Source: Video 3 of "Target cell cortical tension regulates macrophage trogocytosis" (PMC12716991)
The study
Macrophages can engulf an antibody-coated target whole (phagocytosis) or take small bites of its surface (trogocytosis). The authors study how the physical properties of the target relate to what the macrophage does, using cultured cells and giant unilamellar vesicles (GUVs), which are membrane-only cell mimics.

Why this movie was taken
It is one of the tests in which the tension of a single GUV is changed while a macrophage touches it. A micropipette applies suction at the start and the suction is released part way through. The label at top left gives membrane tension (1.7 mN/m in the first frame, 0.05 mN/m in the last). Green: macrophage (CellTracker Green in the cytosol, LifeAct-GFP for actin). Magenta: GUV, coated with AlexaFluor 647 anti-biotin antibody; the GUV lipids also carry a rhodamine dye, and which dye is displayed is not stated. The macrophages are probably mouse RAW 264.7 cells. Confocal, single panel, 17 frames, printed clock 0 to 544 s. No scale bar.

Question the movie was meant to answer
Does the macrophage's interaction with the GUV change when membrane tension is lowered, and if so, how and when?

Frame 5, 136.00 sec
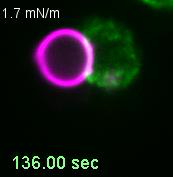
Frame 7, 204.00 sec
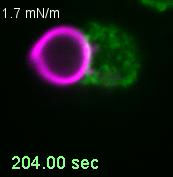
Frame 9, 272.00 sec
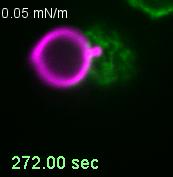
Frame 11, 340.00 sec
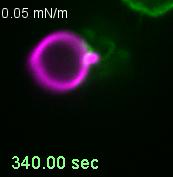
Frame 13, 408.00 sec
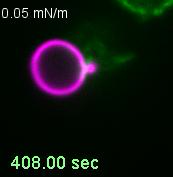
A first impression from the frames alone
The macrophage leaves the optical plane while the GUV stays near its equator, so simple focus drift is not enough. Seen: the macrophage goes from a crisp equatorial cortical ring (0-68 s) to a granular filled profile (102-272 s), then thin curls, then isolated lobes. The GUV, which is smaller than the cell, keeps nearly the same outline. Inference: a pure focus shift large enough to section the macrophage from equator to apex should have changed the GUV circle strongly. The cell and GUV probably moved relative to each other in depth, or the cell flattened, rotated or retracted, or the operator followed the GUV. The change starts before the label changes. It matters because an advancing cup or a bitten piece could lie just above or below this plane.

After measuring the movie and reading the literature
Macrophage leaves the focal plane, its target stays
In this one single-plane movie of one macrophage, the slice leaves most of the cell while the vesicle it touches is still cut near its middle; a focus drift could explain much of the first 340 s, but not easily the last six frames, so a missing cup or bite in this plane should not be read as truly missing.

The first reader saw the macrophage leave the optical plane while the GUV stayed near its equator, and inferred that simple focus drift is not enough. The observation is right; the inference is only partly secured, in one movie of one cell.

The GUV's radius changes by at most 6% over 544 s, while the cell section falls from 3201 to 841 square pixels at 442 s, ending at 1064. The cell begins as a bright rim with a dark centre. From 102 s the centre brightens and the rim dims, then the section breaks into curls and lobes. A particle inside the cell blurs and fades by 204 s. The neighbour does not dim, so bleaching is not the reason.

Is focus drift enough? If the cell were a sphere, no: the shift needed would have cut the GUV circle to about half its radius or less. But real macrophages can have a low roof. When I modelled this, a shared shift of only 10-12 pixels removed a third to a half of the cell section and brightened its centre, at a cost of 2-3 pixels of GUV radius. The measured loss is about 1 pixel, yet the GUV also blurs between 204 and 340 s, and its radius falls along with the cell area. Drift may therefore explain a good part of the first 340 s.

The last six frames are harder to explain by drift. From 374 s the GUV ring is as sharp as at the start, in 6 of 6 frames, but the cell shows only about a third of its first section. Refocusing should have brought the cell back. So either the two moved relative to each other in depth, or the cell itself changed height. By eye, the pointed pole on the pipette side disappears at the same moment, suggesting that the GUV came free or was moved. Which object moved, in which direction and why cannot be tested without a z-stack or logs.

This matters for reading the movie. Its caption describes a switch from phagocytosis to trogocytosis. In this plane the contact arc is 47-54 pixels until 272 s, about a third of the circumference and under the paper's 50% criterion. It falls only after the slice has left the cell's middle, so the fall is not evidence of cup retraction.

The paper does not plot or discuss this. Reviewer 1 questioned sample size and timing, not depth. The other videos cannot test it. I score it as an imaging caveat.

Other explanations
1. Pure focus drift with cell and GUV heights fixed, whole movie: about 15%. For: low-roofed cell model, radius-area correlation, GUV blur to 340 s. Against: frames 12-17, sharp GUV with a third of the cell section (6 of 6); the dark cell centre at 0 s needs a roof at least about 16 px up in the model with axial sigma 4, and then reaching 1200 px2 needs 16 px or more and a GUV radius near 19 px, measured 24.4. A sharper axial response would allow a lower roof, so this is not excluded for 0-340 s.

2. Macrophage flattening, rotating or retracting as the main cause: about 20%. For: living cell, late ruffles and lobes, contact arc 47-54 px until 272 s, then about 30 px and 0 by 510 s. Against: the rim to filled face sequence and the loss of the internal particle are also what slicing near a cell surface gives; nothing in one plane separates the two.

3. Bleaching or display scaling: about 2%. Against: the neighbour does not dim, the cell centre brightens. For: the magenta ring peak falls from 254 to about 200-206, so some magenta bleaching is possible.

4. Splice or a changed z-slice: about 3% for the whole effect, since the change is gradual from 102 s. A changed slice or refocus at 340-374 s alone cannot explain a GUV back in focus with the cell still gone.

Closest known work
Nearest opened: PMC12716991 (source) and its preprint PMC11838726 (passages): same movie, read as a tension switch; depth not discussed in the passages read. PMC13117700 (opened, passages): macrophages on micromanipulated opsonized microneedles, cell centre and rear move with membrane extension and reverse at retraction; same in that a whole cell shifts relative to a held target, differs in being in-plane with no GUV or tension change. PMC3029235 (opened, passages): pipette-held neutrophils push zymosan out about 1.03 um, antibody-coated beads 0.12 um; same in relative displacement, differs in cell, target and direction. PMC8191298 (not opened, title and opening only): comment on 3D imaging of macrophage engulfment. What is left as new: only a caveat about reading this one movie; no new biology.

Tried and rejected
My first conclusion, that focus drift is excluded for the whole movie at under 5%, rested on spherical cells. A low-roofed cell model weakened it, so it now holds mainly for frames 12-17. Bleaching: rejected with the neighbour. Neighbour as a depth reference: fails, it is cropped. Half-maximum pole-tip measure: noisy, not used, so the loss of the pipette-side tip is by eye only. Rim/core ratio: hole filling failed at 0-34 s, replaced by the central disc. Particle values in a check after 340 s include the GUV bud; a check excludes most of it. Area curves from Videos 1 and 2: whole-field projections, not informative about depth. No conversion to micrometres, no scale bar.

